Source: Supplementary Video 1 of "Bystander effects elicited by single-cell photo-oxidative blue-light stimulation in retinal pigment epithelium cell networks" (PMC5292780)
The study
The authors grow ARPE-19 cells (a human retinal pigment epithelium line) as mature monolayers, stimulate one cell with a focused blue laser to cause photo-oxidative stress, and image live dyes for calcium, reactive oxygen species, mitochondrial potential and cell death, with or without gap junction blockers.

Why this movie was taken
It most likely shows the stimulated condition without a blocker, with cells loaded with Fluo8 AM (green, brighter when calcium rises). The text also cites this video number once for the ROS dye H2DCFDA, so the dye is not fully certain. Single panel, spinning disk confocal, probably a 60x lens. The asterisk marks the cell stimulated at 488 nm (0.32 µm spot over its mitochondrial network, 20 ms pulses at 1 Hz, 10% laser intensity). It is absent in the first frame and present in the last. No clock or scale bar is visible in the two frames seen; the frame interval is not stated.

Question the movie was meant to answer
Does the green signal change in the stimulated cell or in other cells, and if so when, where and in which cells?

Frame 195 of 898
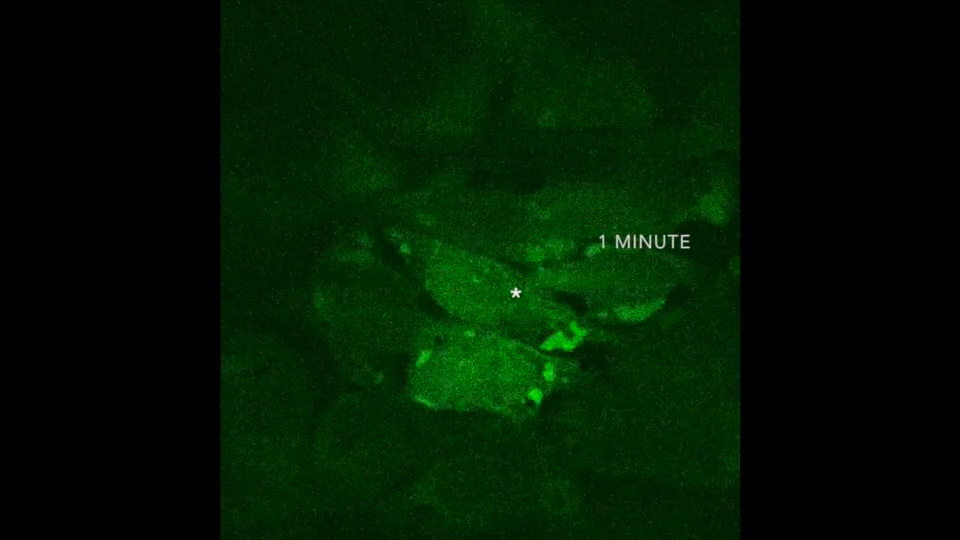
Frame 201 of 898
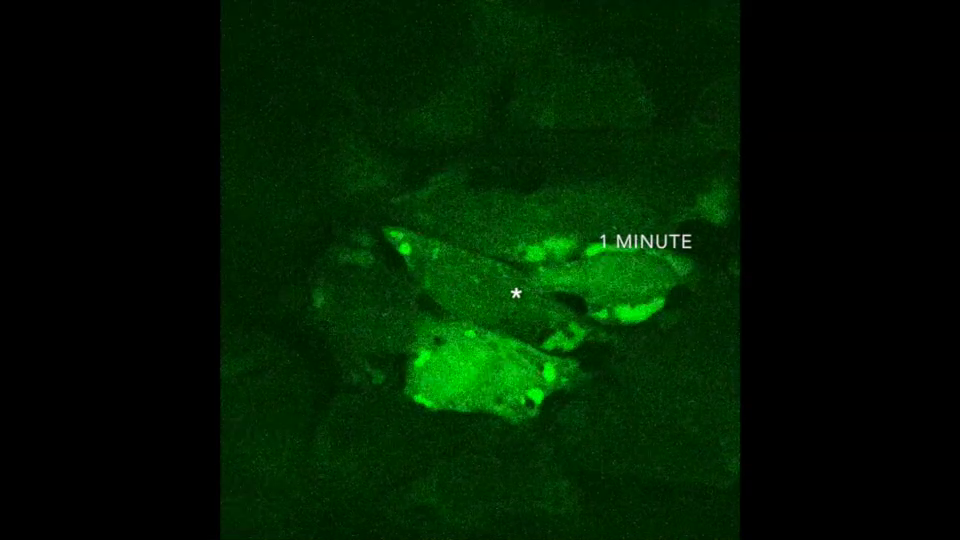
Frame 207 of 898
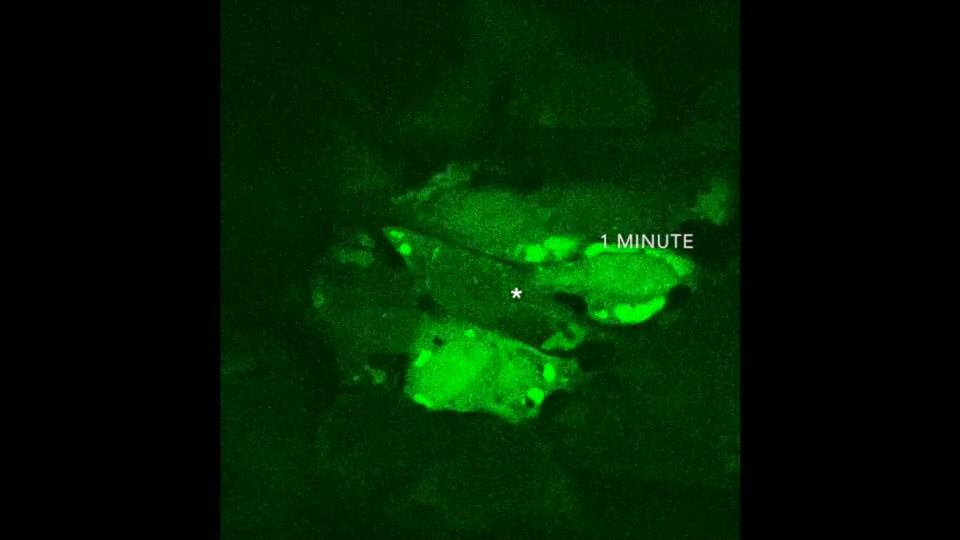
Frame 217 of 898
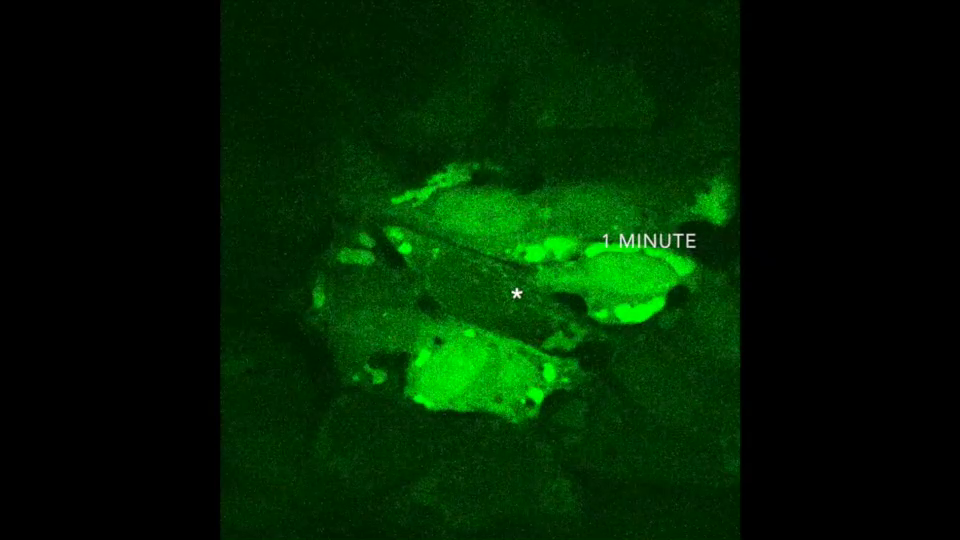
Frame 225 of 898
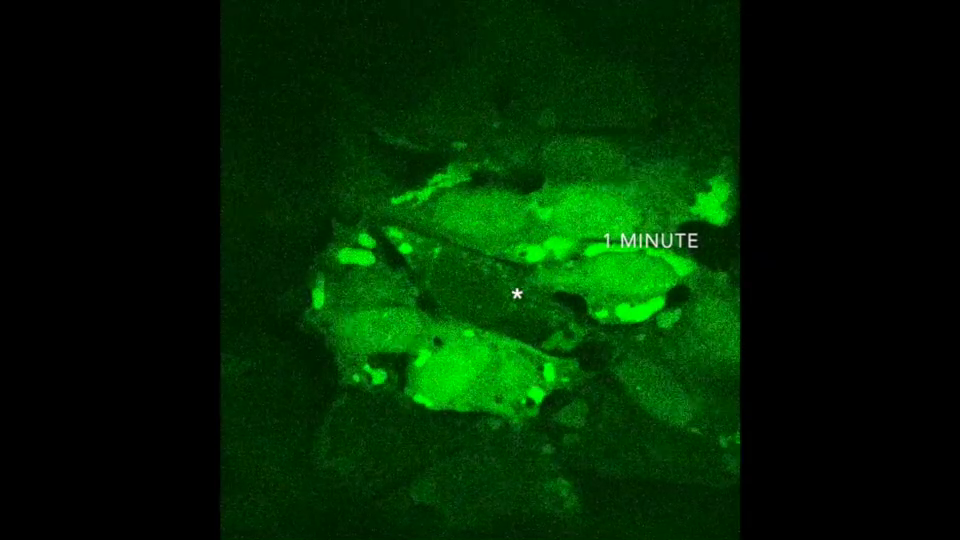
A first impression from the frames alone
The neighbour with the longest, strongest calcium signal is not the one that loses its dye. Seen: the cell beyond the compact body stays brightest of the direct neighbours through about frames 436-589, then dims without developing a dark nucleus or granular remnant. The cell below, whose signal had fallen much earlier, is the one that ends darker than at rest. Inference: the size or duration of the calcium signal does not by itself predict the later outcome. Something else may decide it, such as stronger coupling carrying a harmful factor, mitochondrial calcium load, weaker antioxidant capacity, or earlier onset. It is one pair of cells, and dye loading may differ.

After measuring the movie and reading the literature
Longest-glowing neighbour keeps its dye; another loses it
In one movie, the neighbour of a laser-stressed cell with the longest calcium glow kept its dye while another neighbour, equally bright at peak and first to respond, faded below its resting level; with only one fading neighbour, and a dye that cannot separate falling calcium from lost dye, the cause is untested.

What cannot be tested comes first. Fluo8 has one wavelength, this movie carries no death marker, and one neighbour out of six measured regions loses its dye. No rule about calcium and fate can come from that.

A blue laser stresses one retinal pigment epithelium cell and its neighbours light up about a minute later. The field is the paper's Figure 3a control. The right cell stays above half peak for 360 frames, the cell below for 206, and whole-movie integrals are 60.4k and 37.9k. "Strongest" is wrong: peaks are 171 and 172, with equal steepest rise. The cell below responds first, by about 12 frames. At the end its nucleus has 16% of its resting signal, while the other five regions have 151-283% and a distant unresponsive cell 101%. Under spot sampling 19 of 21 points in the cell below end under rest, against 0 of 36 elsewhere. Granules stay behind, as in the stimulated cell.

The inference is that size and duration do not predict outcome. My main reservation is that losing dye mimics calcium recovery. The decay of the cell below runs smoothly towards a level beneath its own rest, so its signal may be cut short by the very outcome in question. Evidence goes the other way too. Two surviving regions fall to half at about the same time (frames 381 and 415, against 403), and upper-right, with nearly the same integral and duration as the failing cell, keeps its dye. That favours a genuine mismatch between calcium and outcome. Early load does not rescue prediction clearly: it is largest in the nucleus of the cell below, but its cytoplasm is no higher than the right cell by frame 281. I therefore call the interpretation undecided.

Other movies do not settle it. In Video 3, none of six measured surrounding cells loses dye, although several respond strongly. In Video 5 the earlier, brighter neighbour falls from 187 to 23 while another is retained, one pair with what looks like a ROS dye.

The paper shows this cell but does not relate duration to outcome; baseline calcium, its predictor of 20 h death, is equal in the pair. Its drug data already separate Fluo8 response from mitochondrial change and death. Related photodynamic work dissociates peak calcium from where death first appears and finds early bystander membrane damage. What remains is a clear contrast within one field, of a known kind, with cause and mechanism untested. A co-loaded calcium-insensitive dye and a death marker would decide.

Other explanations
1. Outcome truly independent of cytosolic calcium size and duration (about 20%). For: equal peaks; upper-right has almost the same integral (37.7k) and duration (198 frames) as the cell below (37.9k, 206) and survives, so the mismatch does not rest on the right cell alone. Against: a single fading neighbour; dye confound; no mitochondrial or ROS measure.
2. Earliest onset or stronger coupling decides (about 15%; compatible with the main explanation). For: first by about 12 frames; the earlier, brighter neighbour also fades in Video 5. Against: rise steepness equals the right cell's; early integral depends on ROI; in Video 3 early responders keep dye; coupling not measured.
3. Low true calcium with dye retained, or movement/focus (about 5%). Against: loss spans 19 of 21 spots, 0 of 36 nearby. For: outlines shift and ROIs were fixed.
The paper's predictor, baseline Fluo8, does not separate the pair (16.7 and 16.9); upper-right was highest (19.8) and kept dye. That predictor was tested for death at 20 h, not for this.

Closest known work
Nearest: PMC5292780 (opened; source). Same field; baseline calcium tied to later death, and drugs dissociate Fluo8 response from depolarisation and death (2APB blocks spread but not death). Differs: no cell-by-cell test of duration or integral against dye loss.
PMC4496347 (opened at passages): one-cell photodynamic injury; peak calcium tends to rise with distance while death markers appear first in the irradiated cell and nearest neighbours, so peak and early death are already dissociated. Differs: colon carcinoma cells, photosensitiser, no cell pairs in the passages read.
PMC6829494 (opened at passages): bystander membrane integrity impaired within 15 min; fits a leak. Differs: melanoma cells, photosensitiser.
PMC5680572 (opened): authors' commentary, same claims.
PMC3642294 (abstract listing only): sustained calcium kinetics correlate with death in PC12 cells, the opposite expectation.
Left as new: one pair in one ARPE-19 field where the longer-signalling neighbour keeps dye and another loses it.

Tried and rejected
Bleaching, focus and display scaling as sole cause: distant unresponsive cell at 101%. Image saturation: at most 1% of ROI pixels; indicator saturation cannot be excluded. ROI choice: 57 spots. Steeper first rise as marker: rejected, equal. Loss of oscillation: rejected, 0.019 and 0.022. Baseline calcium: equal. Larger early load in the cell below: holds to frame 257 only narrowly in cytoplasm, fails there by 281. Unusually early fall in the cell below: rejected, two survivors fall about as early. Repeat in Video 3: none. Outline matching start to end: not completed. Searches for indicator loss after sustained calcium: no direct match, weak evidence of absence.

